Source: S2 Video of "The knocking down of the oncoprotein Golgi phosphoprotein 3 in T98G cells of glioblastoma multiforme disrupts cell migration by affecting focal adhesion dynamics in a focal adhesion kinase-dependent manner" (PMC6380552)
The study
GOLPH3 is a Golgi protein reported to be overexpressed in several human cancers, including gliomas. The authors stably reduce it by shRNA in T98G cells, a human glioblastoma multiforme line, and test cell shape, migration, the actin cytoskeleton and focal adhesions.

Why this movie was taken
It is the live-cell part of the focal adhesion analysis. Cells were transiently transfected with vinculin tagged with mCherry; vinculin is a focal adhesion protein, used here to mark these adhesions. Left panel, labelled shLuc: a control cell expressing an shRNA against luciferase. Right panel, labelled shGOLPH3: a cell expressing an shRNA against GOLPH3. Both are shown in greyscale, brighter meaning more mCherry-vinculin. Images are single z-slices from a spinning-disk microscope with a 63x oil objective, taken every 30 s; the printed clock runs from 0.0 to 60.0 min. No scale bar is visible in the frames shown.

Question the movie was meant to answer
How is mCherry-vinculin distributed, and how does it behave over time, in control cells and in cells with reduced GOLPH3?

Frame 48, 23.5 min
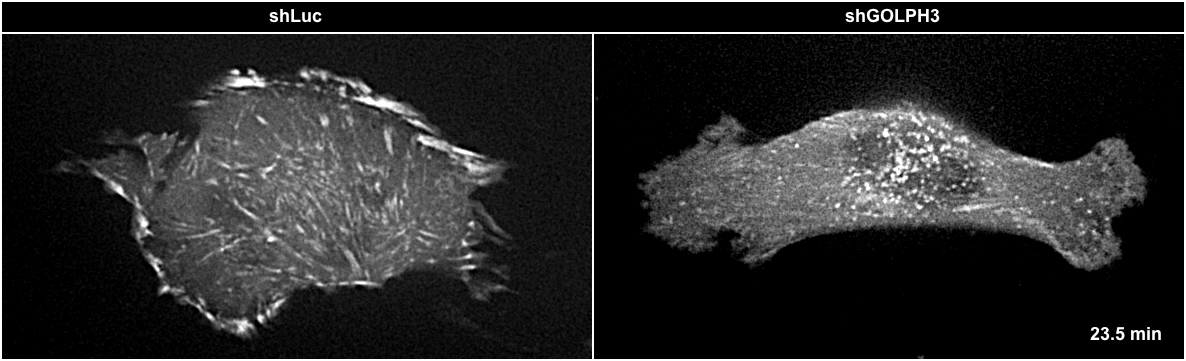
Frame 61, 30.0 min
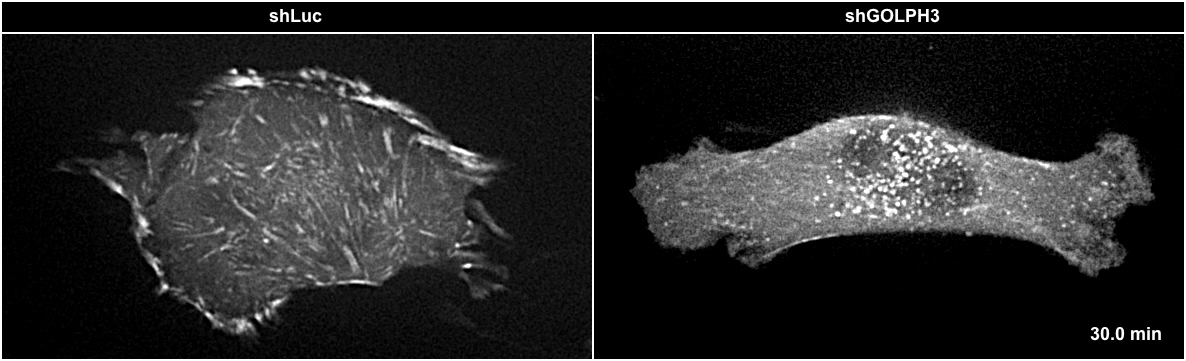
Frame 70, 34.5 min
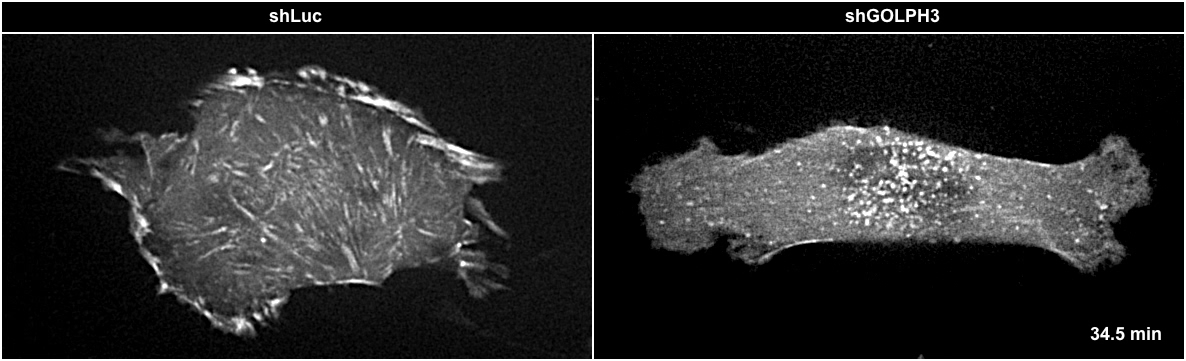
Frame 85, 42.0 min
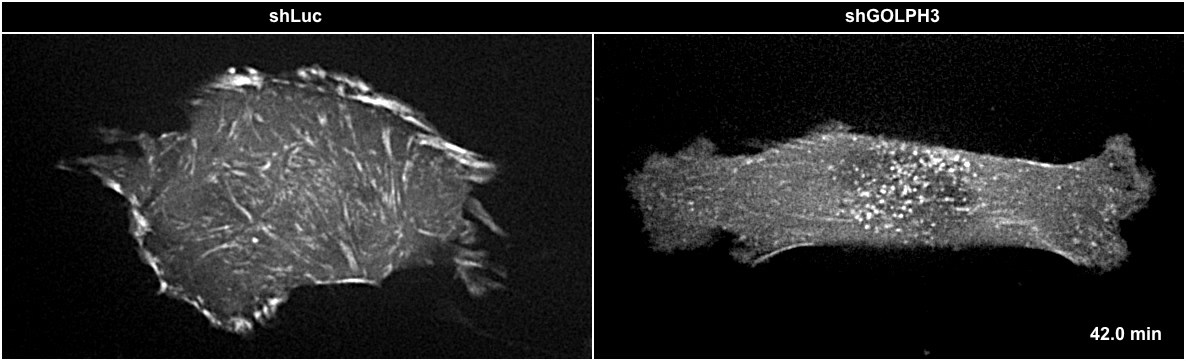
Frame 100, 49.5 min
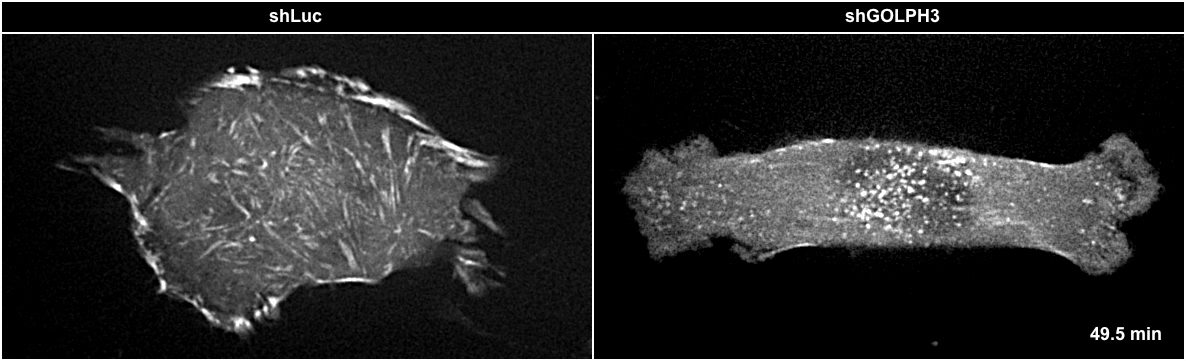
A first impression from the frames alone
The bowed knockdown cell straightens in one abrupt step while both ends hold. Seen: between 33.0 and 33.5 min the bulging flank drops and the opposite concave flank moves outward, each by about 2% of cell length. Puncta and darker areas move with the body, while the flared ends and the long streak under the body stay in place laterally. A small spike remains on the margin that dropped. Known: cells under prestress can recoil within seconds when an attachment fails. Inference: a weak attachment under the bulge may have let go, so tension between the two anchored ends pulled the middle straight. If so, the cell carries substantial end-to-end tension even though its vinculin plaques are thin. A mechanical jolt to the dish or a sudden cortical contraction are alternatives.

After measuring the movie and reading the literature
A bowed cell snaps straighter between its ends
In one tumour cell, the bent middle jumped toward the line joining its two held ends within 30 seconds, after minutes of slower movement; a side attachment giving way could explain it, but no attachment was seen to fail and the force was not measured.

The deciding tests are missing: there is no traction, contact or actin signal, and 30 s sampling cannot resolve the recoil. What can be seen is a movement; its cause is inferred. It was counted once, in one knockdown cell.

That cell lies stretched between two flared ends with its nuclear region bowed to one side. Between 33.0 and 33.5 min the bow flattens. The upper flank falls 8-14 pixels, depending on threshold, and the lower flank moves out 4; both are the largest changes of 120 intervals. It is not stage movement: static debris stays within a pixel, end lobes and streak move 0-1 pixel, the nuclear region about 2 and puncta under the bulge 4-5, against 0-1 in sham pairs.

Three corrections apply. The upper rim was blurred before and sharp afterwards, so part of its displacement is a raised rim coming in. The jump was not isolated: the flank moved at 4 px/min around 27-30.5 min, then jumped, and a smaller paired step at 41 min appears at threshold 30 but not 50. And abrupt edge changes are not special to this cell: the control has local single-flank jumps of 12-19 pixels by threshold. What it lacks is both flanks stepping together, 0 of 120 intervals against 1 or 2.

Passive recoil after loss of flank hold is my leading explanation, about 50%. The mid-span maximum, the taper toward held ends and the straightened flank fit it. Against it, the number of vinculin puncta near the flank did not fall, the neighbouring protrusion had gone some 4 min earlier, and the rim looked lifted already. Mid-cell area and signal each fell about 5%, which favours the main rival, contraction or settling of the raised bulge, about 38%. The outward move of the opposite flank favours recoil. I cannot separate them, and 'substantial' tension is unsupported.

The paper prints the event without comment: Fig 5B kymographs of this cell show the upper edge falling and the lower moving out, while the passages I found discuss puncta persistence. Rescue kymographs also have sharp edge changes, so no GOLPH3 link can be drawn. S1 Video and S4-S6 Figs are too coarse.

Abrupt, rather passive tail retraction on release of adhesions is already described, as is recoil after adhesion failure in fibrous matrices. Only the sideways geometry is left as new, in one cell.

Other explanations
1. Active contraction or settling of the raised bulge (about 38%). For: mid-cell area and signal fall about 5%, width falls 9.8 px, haze above the bulge falls 9.0 to 7.0, rim becomes sharp. Against: the opposite flank moves outward 4 px and the interior shifts the same way, which needs redistribution of volume.
2. Dish jolt or flow as trigger (about 5%). Against: debris still, no defocus at that frame. Not excluded.
3. Focus change alone (about 5%). Against: both edges move the same way, interior sharpness unchanged, puncta under the bulge shift 4-5 px. It may inflate the upper displacement.
4. Stage shift or spliced frames (<2%). Against: debris and lobes still; clock continuous; puncta match before and after.

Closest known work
PMC10881163 (opened at passages): nearest; says mesenchymal tail retraction is abrupt and rather passive, due to release of adhesions. Same: sudden movement on release. Differs: tail, not a sideways move of the body between two held ends. PMC6414652 (opened): adhesion failure then sudden recoil and body translocation, contractility-dependent; there a stretched fibre matrix recoils along the cell axis. PMC6380552 (source, opened): prints the event in Fig 5B kymographs without describing it. Abstracts only: PMC10482382 (tension at concave fronts), PMC6345402 and PMC11082118 (motor-clutch glioma migration). Left as new: only the sideways geometry, in one cell. Ten title/abstract searches did not find it; that is weak evidence of absence.

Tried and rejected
Stage shift, spliced frames and global defocus tested and rejected. Withdrawn from my first version: 'area did not fall' (misread; it fell) and 'no control edge step above 1 px' (true only of a whole-flank median; local single-flank jumps exist). Search for a lost flank vinculin spot: total count did not fall. Recoil fit: unconstrained above, failed below. The second step meets the paired criterion at threshold 30 but not 50. Some debris candidates were the label bar or body edge and were discarded; the one at the lower frame border drifts. Right-neck patch matches unreliable. The suggestion that body movement shortens apparent puncta persistence in Fig 5B was not measured and is not claimed. Scale: Fig 5's 23 um label implies about 0.08 um/px, unconfirmed, so pixels are reported.

